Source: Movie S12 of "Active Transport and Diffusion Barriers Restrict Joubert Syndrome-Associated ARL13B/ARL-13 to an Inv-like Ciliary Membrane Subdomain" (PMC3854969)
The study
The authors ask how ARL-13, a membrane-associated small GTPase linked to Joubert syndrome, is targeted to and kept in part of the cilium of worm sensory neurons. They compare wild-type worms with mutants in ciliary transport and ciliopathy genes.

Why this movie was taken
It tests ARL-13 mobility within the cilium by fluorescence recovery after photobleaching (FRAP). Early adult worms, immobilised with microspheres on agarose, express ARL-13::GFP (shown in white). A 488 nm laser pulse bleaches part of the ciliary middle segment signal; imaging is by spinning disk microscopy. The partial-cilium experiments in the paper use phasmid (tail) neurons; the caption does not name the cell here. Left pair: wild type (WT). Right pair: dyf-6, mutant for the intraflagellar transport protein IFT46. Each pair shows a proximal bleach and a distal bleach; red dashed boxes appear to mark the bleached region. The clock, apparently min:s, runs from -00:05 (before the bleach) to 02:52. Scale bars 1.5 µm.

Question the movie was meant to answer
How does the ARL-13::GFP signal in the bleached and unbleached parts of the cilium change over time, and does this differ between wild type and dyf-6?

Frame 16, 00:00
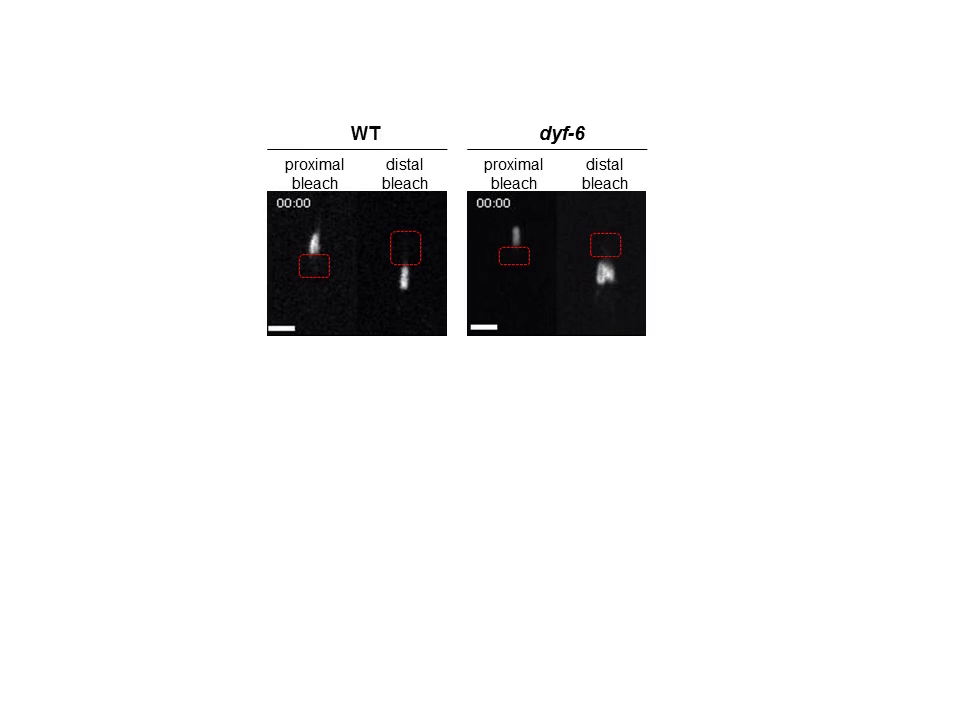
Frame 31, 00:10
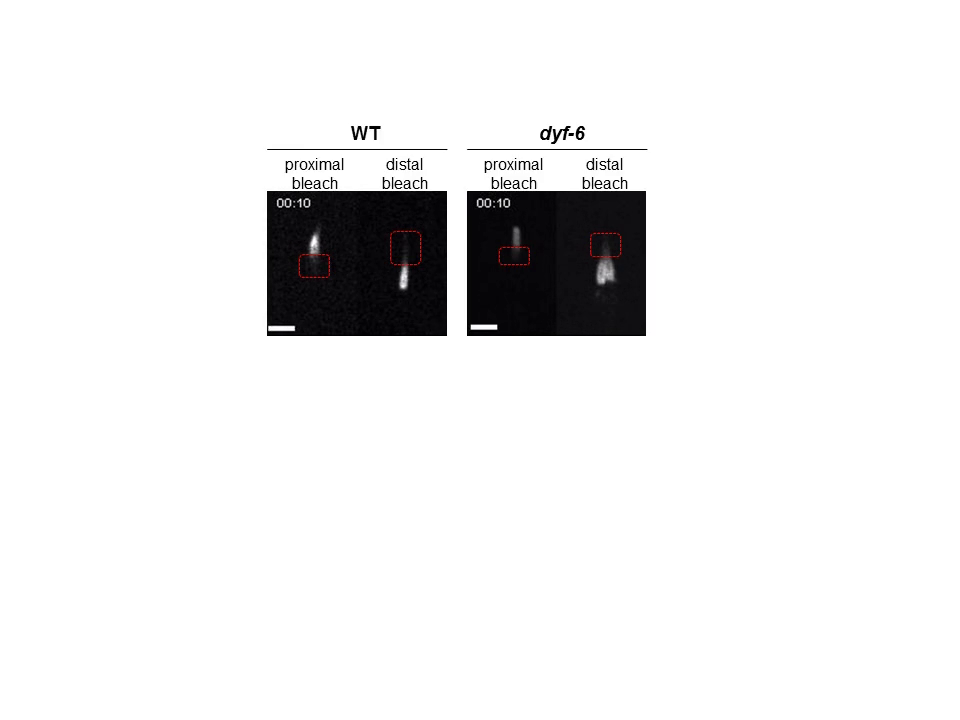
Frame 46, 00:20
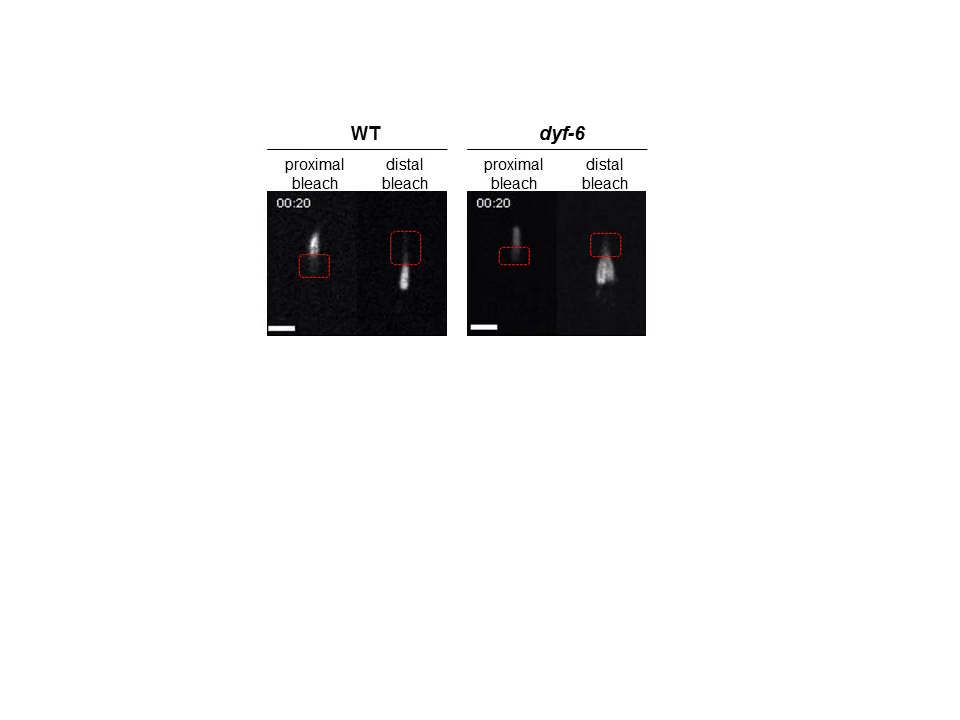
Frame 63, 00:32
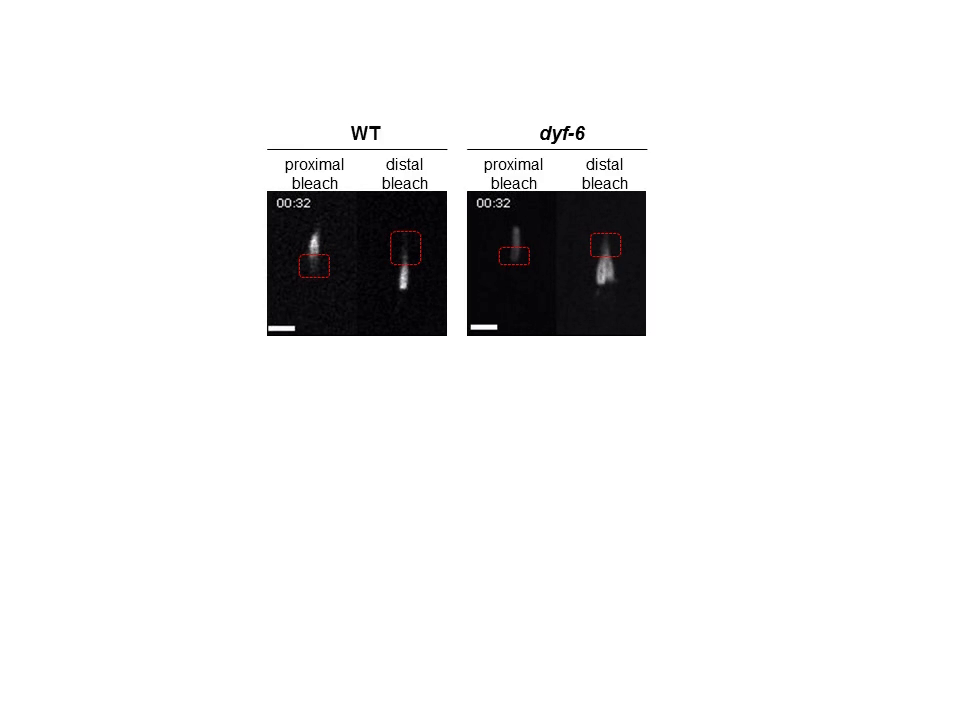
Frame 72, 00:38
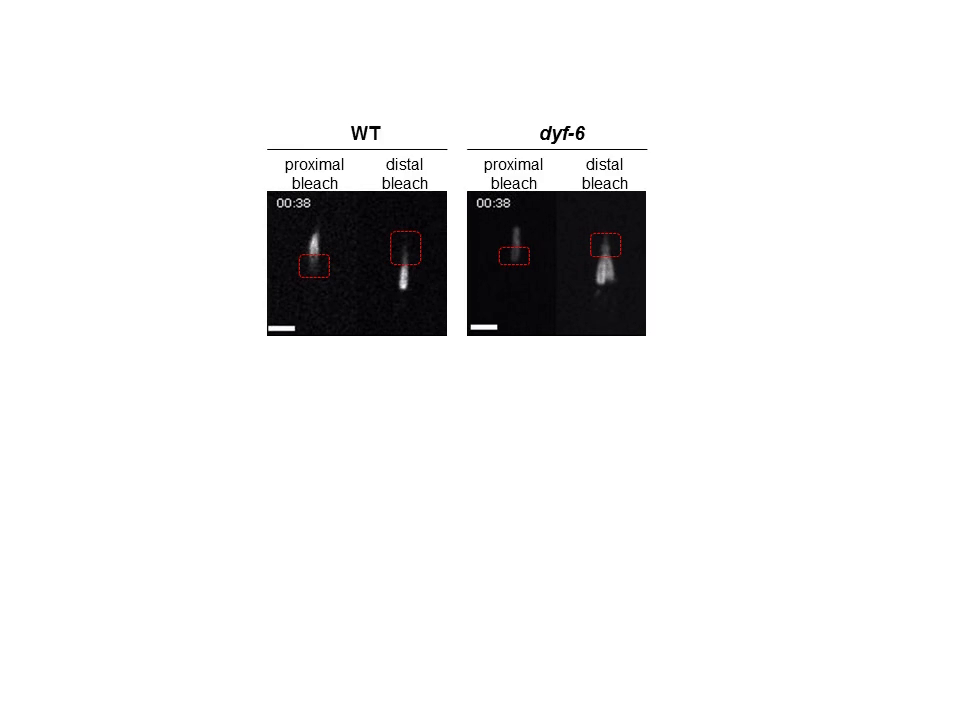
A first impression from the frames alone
ARL-13 refills the bleached stretch faster in dyf-6 than in wild type, so losing IFT46 may free it. Frames and notes: at 00:20 the bleached part stands at about 28% of the spared level in dyf-6 and 16% in wild type. At 01:20 it is about 64% versus 38%, each scaled to its own pre-bleach pattern. The two bleaches are of similar length, so distance does not explain the lead. Established: DYF-6/IFT46 belongs to IFT-B, and human Arl13b complexes include IFT-B proteins (PMC3555713). The same study reported mobility within IFT mutant cilia as unaffected, so a real difference would be unexpected. Inference: binding to IFT-B, or a fuller wild-type axoneme, may slow ARL-13. One cilium per condition, opposite bleach directions, overlapping mutant cilia and stray bleaching could also produce the gap.

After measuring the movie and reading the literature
Ciliary ARL-13 refills faster in dyf-6 mutants
In the first 80 seconds after part of a worm cilium is bleached, both cilia lacking the transport protein IFT46 regain ARL-13 faster than both normal cilia in this movie, a result the paper itself already reports, plots and captions.

ARL-13 lies in the membrane of the worm cilium's middle part. If it moves there, a bleached stretch refills from its unbleached neighbour. The first reader saw faster refilling in dyf-6 (IFT46) than in wild type.

What could not be tested comes first. The movie has four cilia, one per genotype and bleach direction. No movie opened (0 of 3) repeats a partial bleach, and none tests ARL-13 that cannot bind IFT-B. Cause is therefore untested.

What is seen: at 10, 20, 40 and 80 s, 2 of 2 dyf-6 cilia lead 2 of 2 wild-type cilia, under two sets of masks. For the reader's pair the ratio at 80 s is 0.58-0.66 against 0.35-0.38, with scatter of 0.01-0.04. A diffusion fit using each cilium's own length separates the genotypes without overlap up to 100 s: 0.0066-0.0134 against 0.0024-0.0039 um2/s.

What speaks against it: by 169 s the reader's pair reverses, with wild-type proximal at 0.82-0.95 and dyf-6 distal at 0.64-0.73. Fits to 170 s touch at 0.0053. One constant rate does not describe either of these two cilia well. The dyf-6 distal cilium slides 0.5 um at about 45-80 s, fading is uneven, some pixels are saturated, and total signal rises 22% in wild-type distal, unexplained. The early lead precedes the slide, and leaving the slide uncorrected lowers the dyf-6 value.

The source paper already has the finding. The movie caption tells viewers to note the faster recovery in dyf-6. The text gives 43 s against 124 s (p=0.05) and cites this movie; Fig. 4C plots 14 and 16 worms; Fig. 6C draws faster diffusion in IFT mutants. The Discussion proposes contact with IFT trains or crowding, and Fig. 5D shows human ARL13B binding IFT46 and IFT74. The reader's remark that the same study found mobility unaffected comes from the group's 2012 meeting abstract, which the full paper reverses.

One small caution remains. Bleaches were matched by per cent of length. The one example dyf-6 cilium in Fig. S5B is about half the wild-type length by eye, which in a simple model shortens half-time almost fourfold at equal mobility. Fig. 3C means look alike, so this is at most a likely contributor, not a shown one.

Verdict: real within the first 80-100 s, mechanism open, already printed. Low interest as a new finding.

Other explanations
(1) Geometry: a shorter cilium refills sooner at equal D. For: the single example dyf-6 cilium in Fig. S5B is by eye about 2.4 um v 4.7 um WT; simulated half-time at D=0.0035 falls from 401 s (4.5 um) to 105 s (2.3 um); Fig. S5C matches per cent of length only. Against: mean compartment lengths look alike in Fig. 3C, dyf-6 not starred; the movie's compartments measure 2.8 and 3.5 um (WT), 3.2 and 2.6 um (dyf-6), the 3.2 including faint signal below the cilium, and length-aware fits still differ. Sole cause 12%, contributor to the published half-time 30%. (2) Supply from outside: against, slow and partial whole-cilium recovery; but total signal rose 22% in WT distal, which would favour WT, not dyf-6. 4%. (3) Imaging artefact (slide, focus, overlap of two cilia, saturation, uneven fading): for, all present, and the late reversal may come from them; against, the lead exists by 20 s, before the slide, and uncorrected slide lowers the dyf-6 value. 8% as sole cause. (4) Choice of example cilia: one per condition; p=0.05 in the population. 10%. (5) Among true mobility causes, membrane crowding or altered axoneme instead of IFT-B binding: not distinguishable here, about 40%.

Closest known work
Nearest: PMC3854969 (opened; the source) - same movie, same finding, same proposed mechanism; it gives half-times, not diffusion coefficients. Left as new: only my length-aware D estimates, the late reversal in these example cilia, and the caution about absolute length. PMC3555713 (opened in full; the group's 2012 meeting abstract): says ARL-13 mobility in IFT/BBS/MKS mutant cilia was unaffected, opposite to the full paper; it is the source of the reader's statement that 'the same study' found no effect. PMC3736543 (opened in passages): half-cilium FRAP of SSTR3 in mammalian cilia, D=0.25 um2/s, unchanged by ciliobrevin; different protein, drug not IFT-B mutant. PMC10846610 (abstract only): PKD2 mobility in Chlamydomonas; different protein.

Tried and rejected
Fixed-box ratio for dyf-6 distal falls falsely after the slide. First edge tracker locked onto the clock text in the proximal panels and was redone. Free-plateau exponential fits hit bounds in both proximal panels, so those half-times are not used. Saturation count in a check included labels and is not used. Outside supply as the main source was rejected. My earlier upper bound of 5-fold for the D gap was too narrow and is replaced by the ranges of a check. Nine literature searches showed no later re-measurement of ARL-13 mobility in IFT mutants.

